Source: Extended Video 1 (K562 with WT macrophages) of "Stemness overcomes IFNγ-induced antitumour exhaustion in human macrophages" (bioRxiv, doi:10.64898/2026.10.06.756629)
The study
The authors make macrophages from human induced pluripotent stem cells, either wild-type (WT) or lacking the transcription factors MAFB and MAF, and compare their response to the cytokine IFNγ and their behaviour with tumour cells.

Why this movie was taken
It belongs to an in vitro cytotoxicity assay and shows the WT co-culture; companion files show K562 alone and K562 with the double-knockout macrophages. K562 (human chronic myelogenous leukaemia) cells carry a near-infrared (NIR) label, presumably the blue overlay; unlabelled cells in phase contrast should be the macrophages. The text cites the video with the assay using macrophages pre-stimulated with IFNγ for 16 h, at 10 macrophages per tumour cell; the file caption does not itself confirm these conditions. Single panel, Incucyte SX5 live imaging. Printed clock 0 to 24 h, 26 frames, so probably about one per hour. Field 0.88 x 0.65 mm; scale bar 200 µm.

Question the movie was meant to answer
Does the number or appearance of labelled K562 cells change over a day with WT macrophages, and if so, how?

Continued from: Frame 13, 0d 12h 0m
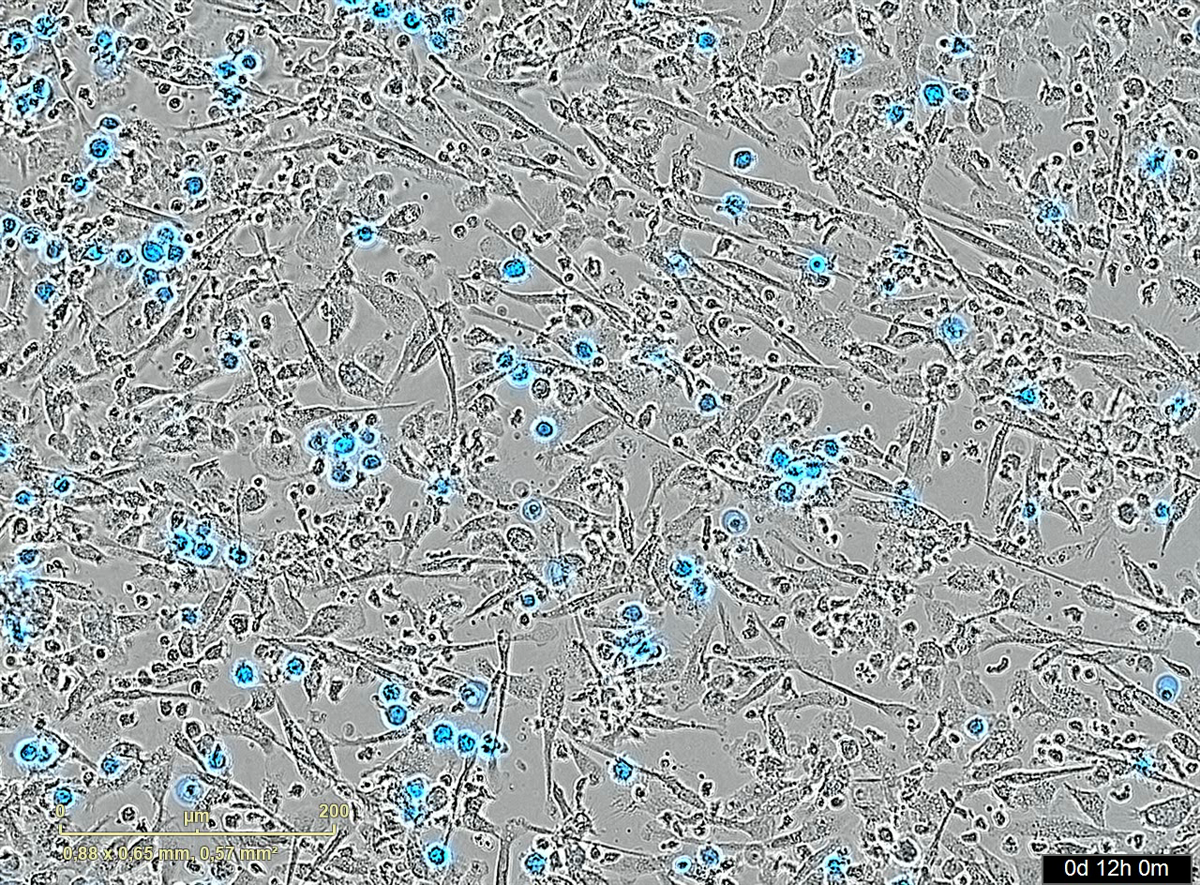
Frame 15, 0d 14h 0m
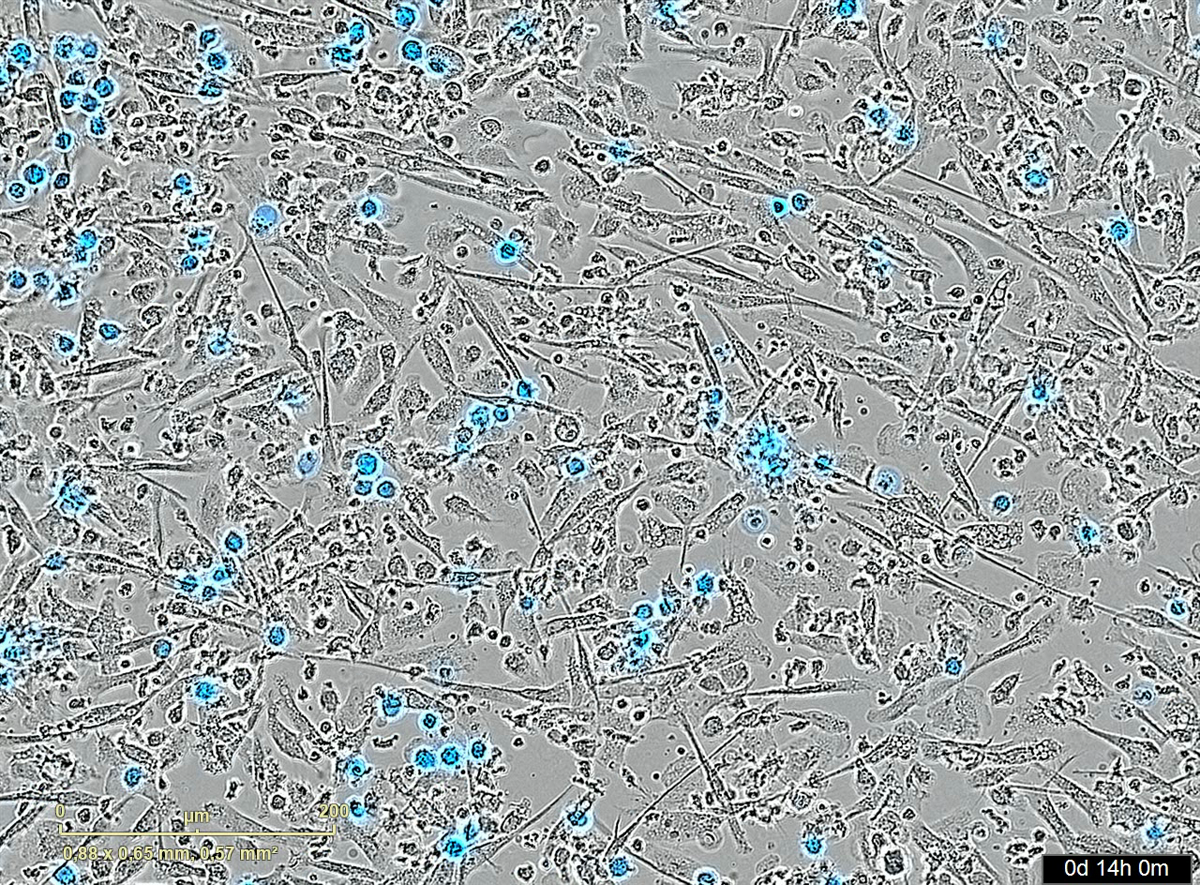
A swollen K562 cell probably ruptures in this interval. The ballooned cell near the far edge held its bubble and full label from 7 h through 13 h; by 14 h only a small, faint, speckled remnant lies about 20 µm away, with roughly four fifths of the label gone. So sudden a loss after hours of steady signal fits the membrane giving way and the contents spilling, and no macrophage is seen engulfing it first. Higher up, another labelled body is now a smooth, pale sphere about 25 µm wide, probably a further swollen cell.

Five or so bright cells in one group have become three beside a pale oval cell with a dense core, seen at both 13 and 14 h. It could be a swollen group member or the faint-rimmed cell that lay near here at 11 h.

The crowded central-right K562 group draws together into one bright, speckled mass ringed by granular bodies, but similar masses have separated before. Smeared label in the edge cluster persists, so breakup or uptake remains possible there. Elsewhere, a K562 cell stays round for at least an hour among macrophage processes. Overall numbers hold.

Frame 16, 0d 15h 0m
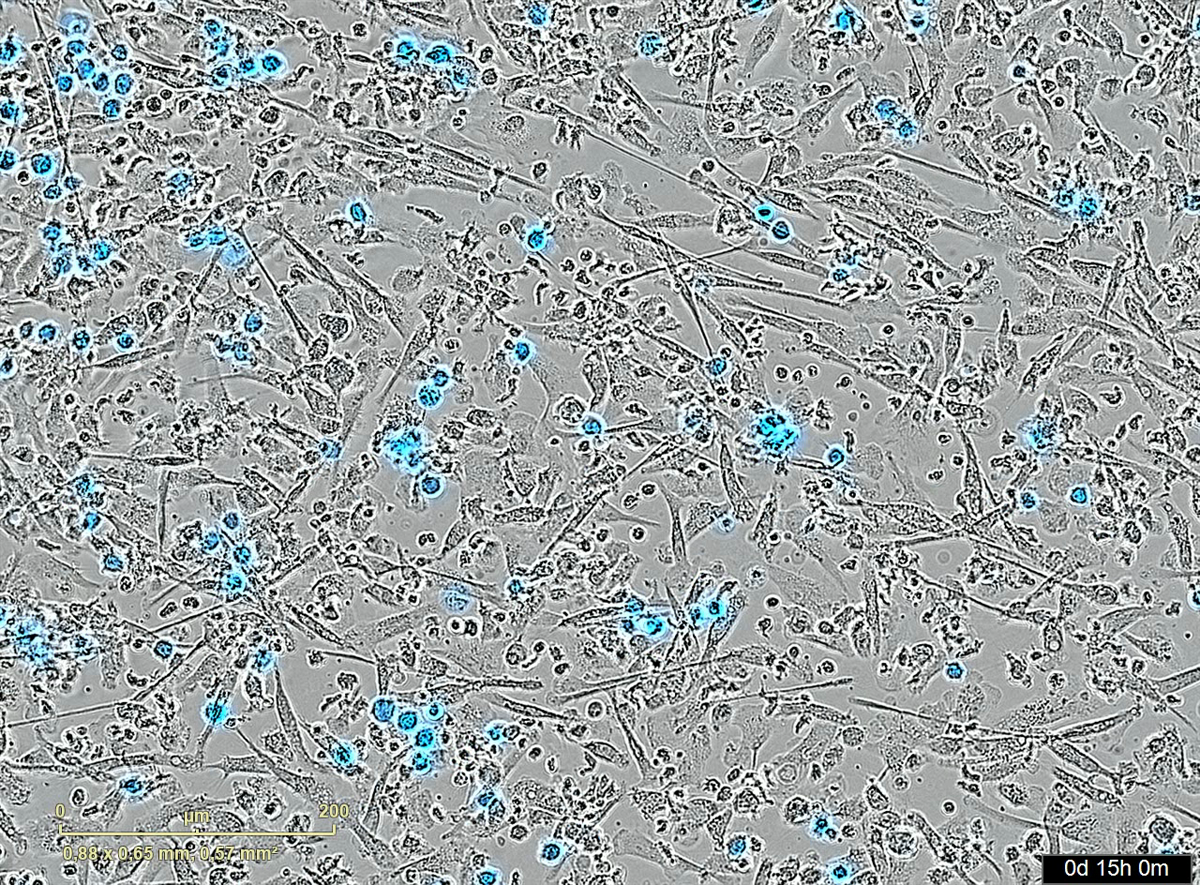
K562 cells are being drawn into tighter groups among the macrophages, and a few dead or dying cells are disappearing. The faint remnant of the ruptured cell near the far edge is gone, so lysis and dispersal took no more than two hours once its label began to fall. The smooth, pale sphere higher up now seems to lie against brighter cells.

Five scattered K562 cells in the lower part of the field appear as a compact group of five: crowding without loss, although one looks paler. Macrophage pulling, cell adhesion or drift could gather these non-adherent cells. A bright, jagged cluster among granular bodies now lies near where three round K562 cells and a pale oval one sat. It may contain some of them, but a neighbouring group has also moved, so the pale cell's fate is unclear. The central-right mass stays bright and speckled for a second hour; damage or tight packing would both fit.

A pale cell with a faint rim, seen for several hours, is gone from its place, with only a smaller labelled body nearby; rupture or clearance would fit. A pale, speckled cell also appears in the lower centre. Overall K562 numbers show no clear change.

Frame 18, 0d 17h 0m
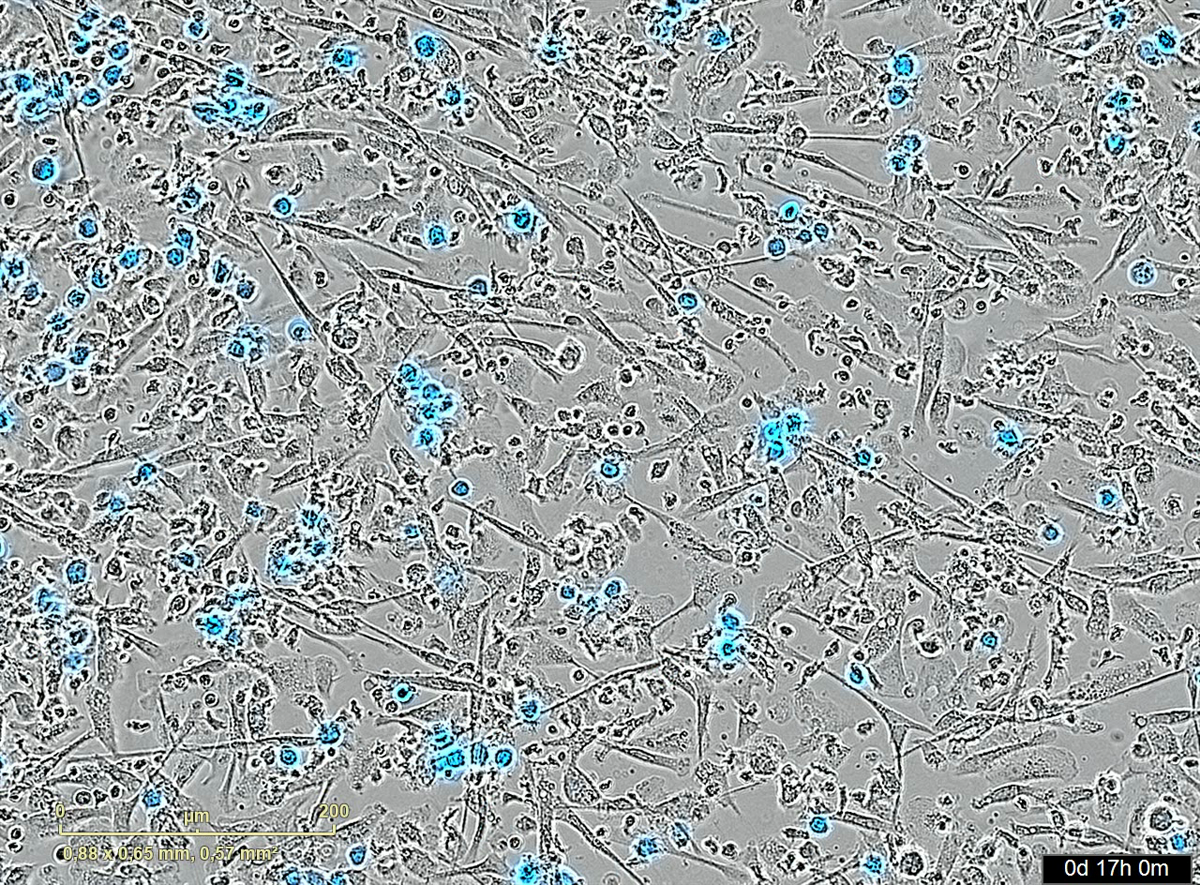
K562 groups keep forming and loosening among the macrophages, and only a few cells show damage that lasts. The bright, jagged cluster I thought might hold dying cells opens into a chain of at least four distinct, mostly round K562 cells by 17 h, so crowding explains most of its look. A group to its lower left does the reverse: separate cells at 15 h draw into a ragged mass of label and granular bodies by 16 h and stay that way at 17 h. Macrophage attack or simple compaction would both fit.

The pale, speckled cell in the lower centre is stronger evidence of death, because it persists through 16 h and does not regain strong label. At 17 h it looks fainter and ragged against granular unlabelled cells. Neighbours lying over a swollen corpse would give that look as readily as breakup or uptake. Another paler cell, near the right edge, stays round in open space for at least an hour. The central-right mass remains bright, with some rounded members now discernible, which weakens the case for wholesale breakup. Labelled numbers show no clear change.

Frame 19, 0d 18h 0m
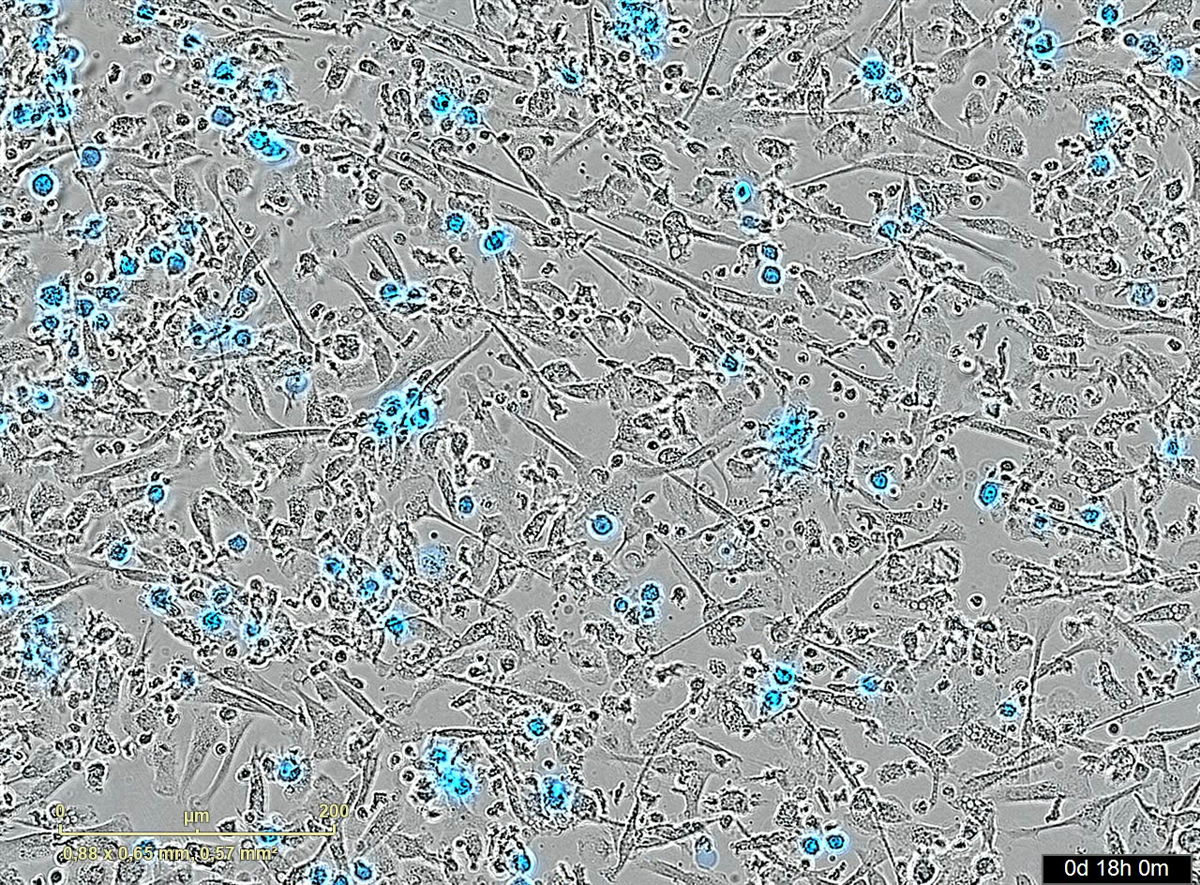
K562 cells keep cycling between crowding and separation, while a small set of pale cells looks increasingly committed to death. The ragged mass I followed from 16 h opens into several distinct, strongly labelled cells, so compaction explains it better than macrophage attack. The nearby chain does the opposite and bunches up beneath macrophage processes.

The pale, speckled cell in the lower centre is again a rounded, faint body, so its ragged look at 17 h came from neighbours lying against it. It is probably a swollen corpse that has not been taken up. The pale cell near the right edge now looks uneven against unlabelled cells, consistent with collapse or early clearance. Near the bottom edge a smooth, evenly pale bubble appears beside a dense body, the same swollen form seen in the cell that ruptured earlier.

The central-right mass turns diffuse and speckled, its rounded members harder to make out; renewed crowding, focus or local breakup could each do this. Labelled numbers stay roughly steady, with neither the expected growth nor wholesale killing.

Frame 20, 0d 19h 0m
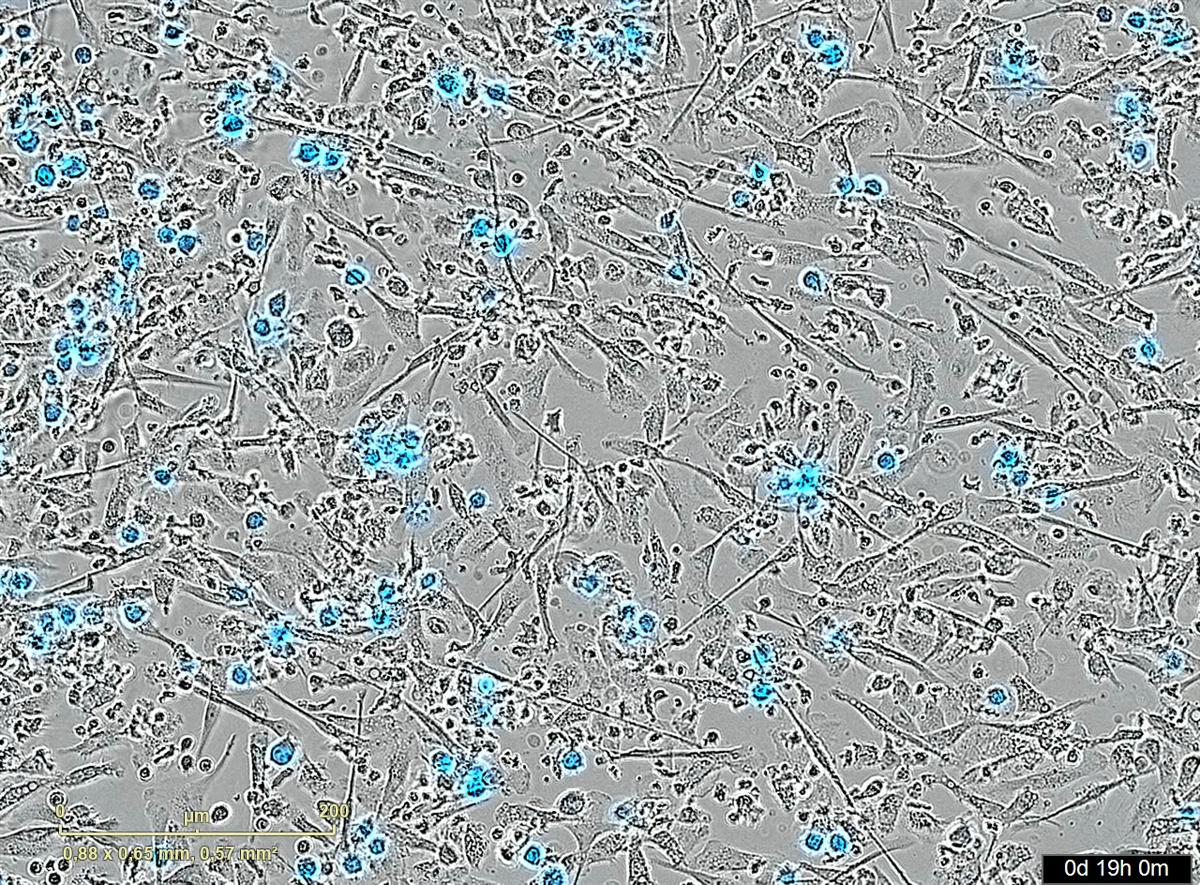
The macrophages seem to be rearranging the K562 groups more than destroying them. The central-right mass has drawn from a diffuse, speckled patch into a smaller, brighter cluster about 30 µm away, with elongated macrophages radiating around it. Pulling by actomyosin in those processes could gather loosely attached K562 cells this way, though K562 adhesion or drift could contribute. This weakens the breakup I suggested at 18 h, but label is still irregular inside the cluster and local damage remains possible. The dense group at the upper edge does the opposite, loosening until individual labelled cells can be seen.

Pale K562 cells remain the best candidates for death. A faint, ragged, speckled body beneath the left-centre group is probably the lower-centre corpse, carried some 35 µm and now less rounded. The smooth pale body near the bottom edge is gone from its place, by detachment, movement or clearance. Neither shows traceable engulfment, and the number of strongly labelled cells remains roughly steady.

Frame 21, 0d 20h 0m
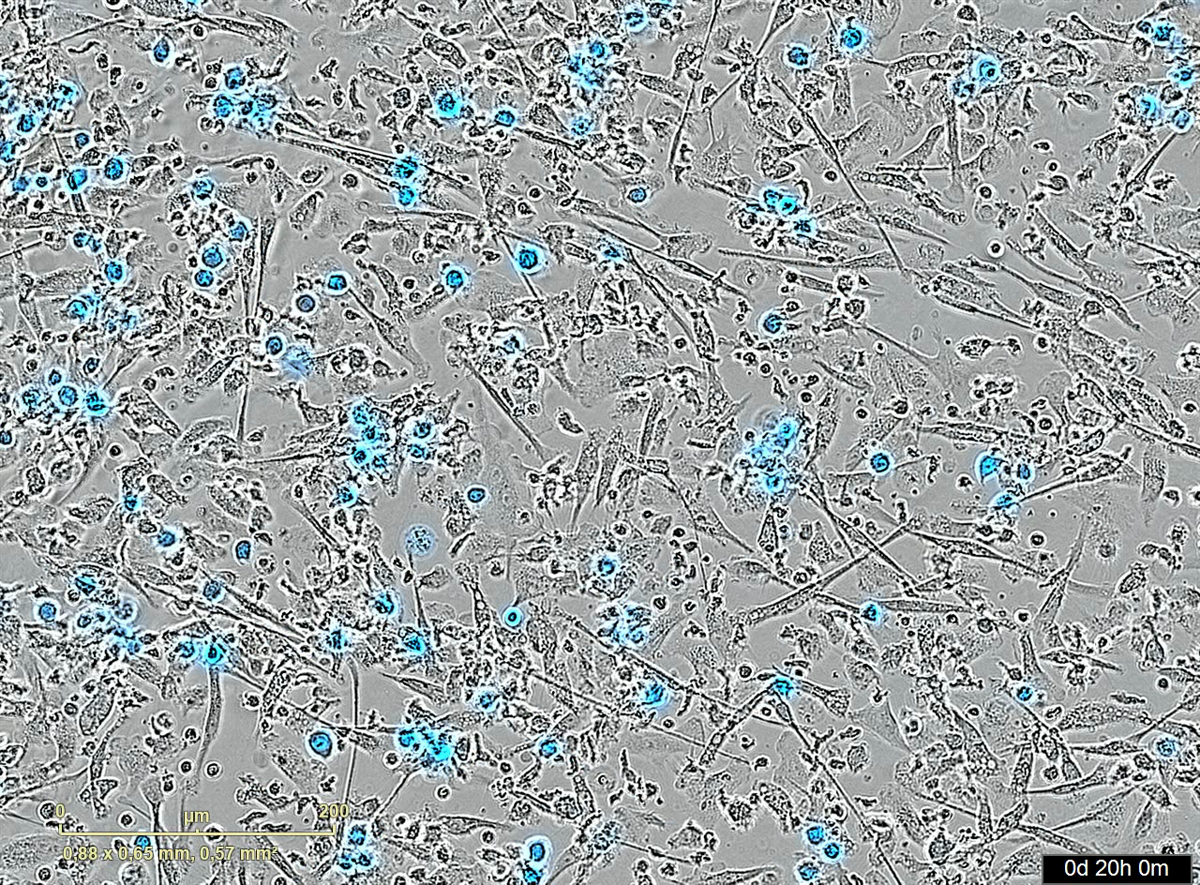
A patch of spilled or spread K562 label becomes distinct in the upper left-centre. At 19 h two labelled cells sat there with a diffuse fringe, and diffuse label was already present beside round cells in this area at 17 and 18 h. By 20 h one strongly labelled round cell remains beside a pale, feathery patch with no clear outline, and a weaker round cell nearby may be the second. The patch is therefore more likely the remains of an already damaged cell, now exposed, than a cell that burst within this hour. Ruptured contents, or a macrophage spreading over or taking up remains, would fit, and the patch needs to persist.

The faint, speckled corpse below the left-centre group is round again and sits about 20 µm away in open space. Its raggedness at 19 h was therefore probably neighbours lying against it, and it remains unengulfed hours after it first looked dead, so any clearance by these macrophages is slow here.

The left-centre group itself opens into two sets of distinct, bright K562 cells, and the central-right cluster loosens and elongates, still patchy. Strongly labelled cells show no clear change in number.

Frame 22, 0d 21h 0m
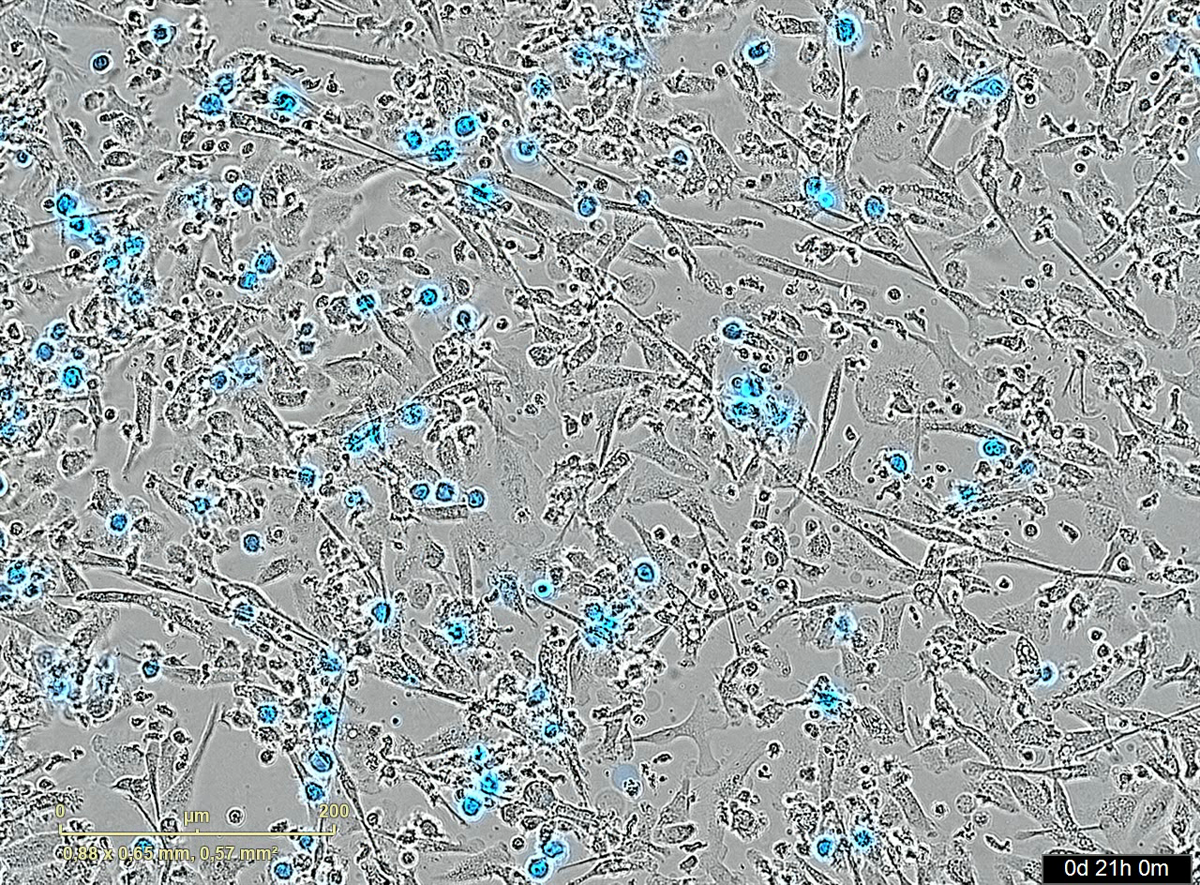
The remains of at least one K562 cell persist as a disrupted patch. The pale, feathery patch in the upper left-centre is now smaller and more speckled, against granular unlabelled cells. It still lies beside a round labelled cell, and if this is the same pair, they have moved together by about 40 µm. Lasting for another hour without regaining an outline argues against a brief focus or overlap effect, although macrophage uptake and remnants stuck to a macrophage's surface look alike here.

The rounded, speckled corpse has left its open space. A ragged, pale, speckled body about 70 µm away, now against unlabelled cells, may be it, so capture or clearance is possible but not traceable. A separate smooth, very faint bubble about 20 µm wide appears in open space near the lower centre, beside a dense granular body: probably another swollen, dying cell, with its core at one side.

The left-centre K562 group regroups into a compact, ragged cluster and a row of round cells, while the central-right cluster tightens again. A labelled group near the upper right edge is largely gone, but it could have left the field, so this is not evidence of killing.

